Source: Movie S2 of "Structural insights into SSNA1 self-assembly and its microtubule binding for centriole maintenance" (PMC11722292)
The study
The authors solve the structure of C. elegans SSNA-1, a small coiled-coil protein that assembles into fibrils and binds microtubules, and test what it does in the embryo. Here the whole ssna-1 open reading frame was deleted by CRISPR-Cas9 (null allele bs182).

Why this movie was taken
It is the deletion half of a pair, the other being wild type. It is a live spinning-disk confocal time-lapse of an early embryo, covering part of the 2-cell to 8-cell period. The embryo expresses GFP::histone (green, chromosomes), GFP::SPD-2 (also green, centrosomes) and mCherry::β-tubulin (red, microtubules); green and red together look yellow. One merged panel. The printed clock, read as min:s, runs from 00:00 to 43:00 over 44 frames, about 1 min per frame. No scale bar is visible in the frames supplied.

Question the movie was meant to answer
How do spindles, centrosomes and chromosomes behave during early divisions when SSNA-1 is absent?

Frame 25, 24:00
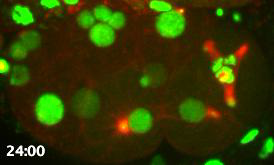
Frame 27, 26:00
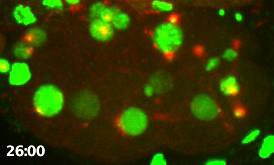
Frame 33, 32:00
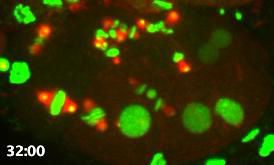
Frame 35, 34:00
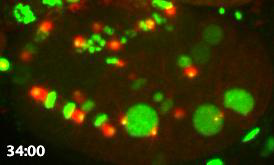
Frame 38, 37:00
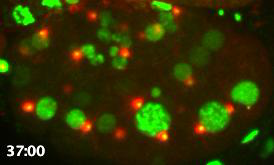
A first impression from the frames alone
A multipolar cell separates its chromatin no later than bipolar cousins in the same embryo. Frames: the multipolar cell loses its nuclear outline between 28:00 and 29:00 and its chromatin is split by 31:00, about 2-3 min. The more anterior ventral cell breaks down at about 30:00-31:00, aligns at 32:00-33:00 and splits by 34:00, about 3 min. This comparison within one embryo removes the temperature difference that weakens the comparison with the wild-type movie. Inference: there is no detectable checkpoint delay, either because holocentric kinetochores become attached despite the extra poles or because checkpoint signalling is weak in these AB-lineage cells. One-minute sampling could hide a short delay.

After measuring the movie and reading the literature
One four-poled worm cell starts splitting without clear delay
In one worm embryo lacking SSNA-1, one cell with four spindle poles began to split its chromosomes about as soon as two two-poled relatives but finished about two minutes later, and two other multi-poled cells did not clearly fit the pattern, so no rule about a missing safety delay follows.

The tests that would decide whether the checkpoint acted (faster imaging, a kinetochore reporter, checkpoint depletion, more embryos) cannot be run on this movie. What follows is timing only, from one embryo.

When a cell builds too many spindle poles, does it wait before pulling its chromosomes apart? The paper's Figure 1D shows this embryo and marks the cell in question, so the genotype is secure.

The cell has four poles. Its nuclear outline disappears between 28:00 and 29:00 (histone index 168 to 37). Two large chromatin masses appear at 31:00 at four of five thresholds and at 32:00 at the lowest, and then move apart (16, 35, 48 pixels). First separation takes 2-3 min. The anterior ventral bipolar cell takes 3 min. Following the previous division shows that the faint nucleus beside the polar body is the tetrapolar cell's sister; it is bipolar and also takes 3 min. So the reader's frame times hold, against two of two dated comparators.

The wider claim does not hold. The tetrapolar cell starts on time but finishes late: its upper chromatin, with a trailing strand, parts only at 34:00, about 5 min after envelope loss. Of the two multipolar cells that could be timed, only this one was no later than bipolar cells in the embryo. Multipolar P2 took 4 min, against 2 for EMS and 3 for the others; wild-type P2 also takes 4, so lineage may explain it. A third, many-poled cell gave no anaphase time but reached round nuclei after 8-9 min, against 6-7 in bipolar cells. It began multinucleate, so it is weak evidence for delay, but it does not support the absence of one.

The endpoint is also imperfect. Detached pieces exist before anaphase, both in this cell at 29:00 and in wild-type P2, so the first gap may be chromatin sorted onto several plates. Each interval carries about one minute of error either way.

Why the tetrapolar cell was not visibly held is untested. AB cells do activate the checkpoint on monopolar spindles, more weakly than P1, so attached kinetochores or weak signalling remain equally open. The source paper and its published version give no timing in the passages read, nor did timing searches of the companion paper. That extra poles need not delay anaphase is, from memory, an old sea urchin result I could not open. What is left is one sister-to-sister timing: modest, under-powered and in line with expectation.

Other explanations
1. A delay of about 1 min hidden by sampling: about 30%. For: each interval carries +/-1 min; multipolar P2 takes 4 min where mutant EMS takes 2, against 4 and 3 in wild type. Against: the tetrapolar first split shows no hint of it.
2. The first gap is chromatin sorted onto several metaphase plates, not sister separation: about 30%. For: gap closes at threshold 70, separate pieces occur before anaphase at f30, upper mass parts only at f35. Against: the two large masses move apart from f32 on and the lower one rounds by f35-36. If anaphase began at f33 the interval is 3 min and still equals the bipolar cells.
3. Multipolar mitosis really is longer and the first split misleads: about 25%. For: completion about 5 min; many-poled neighbour 8-9 min to round nuclei against 6-7. Against: that neighbour began multinucleate and overlaps in projection.
4. Lineage pace, not pole number: about 15%. For: the ventral cells descend from another product of an abnormal AB division. Against: the sister also takes 3 min, though its identity rests on following a dim nucleus by eye.
5. Weak checkpoint in AB cells as the cause: untested. For: AB is weaker than P1. Against: AB still activates it on monopolar spindles.
These overlap and do not sum to 100%.

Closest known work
Nearest opened: PMC13104992 (passages) times mitosis in C. elegans two-cell embryos from envelope loss at 20-s intervals and finds AB cells delay on monopolar spindles, less than P1. Same question; it differs in pole number (one, not four), stage and use of checkpoint activation.
PMC12141670 (passages): companion ssna-1 deletion paper, same markers; 89.7% of embryos form multipolar spindles, mostly three poles. No timing found by search.
PMC7290841 (passages): C. elegans embryos are classed as checkpoint-competent with microtubule drugs; no multipolar timing found.
PMC12599939 (passages): multipolar spindles in 6/14 two-cell ssna-1 embryos; no timing found.
PMC11296703 (abstract only): centrosome loss prolongs mitosis through the checkpoint.
Recalled, not opened and not found: sea urchin work by Sluder and colleagues that the anaphase checkpoint does not monitor excess poles. Galli and Morgan 2016 and Gerhold 2018 were seen only in a reference list.
Left as new: one sister-to-sister timing of a four-poled and a two-poled C. elegans blastomere.

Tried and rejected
Dating envelope loss by red tubulin entering the nucleus: unreadable from compression ringing. The nuclear histone index failed for the dim ventral sister, EMS and multipolar P2, so those use outline, area or eye. Pole tracking lost poles once the tetrapolar cell spread after f32, so pole separation was not used. Left anterior bipolar cell and second-division AB cells, including a multipolar one: end-on or overlapping spindles, endpoints uncertain by 1-2 min, not counted. Mutant versus wild-type timing: EMS takes 2 min in the mutant and 3 in wild type, so the recordings may differ in pace. Object counts in the many-poled cell: pieces are separate before any recognisable anaphase.

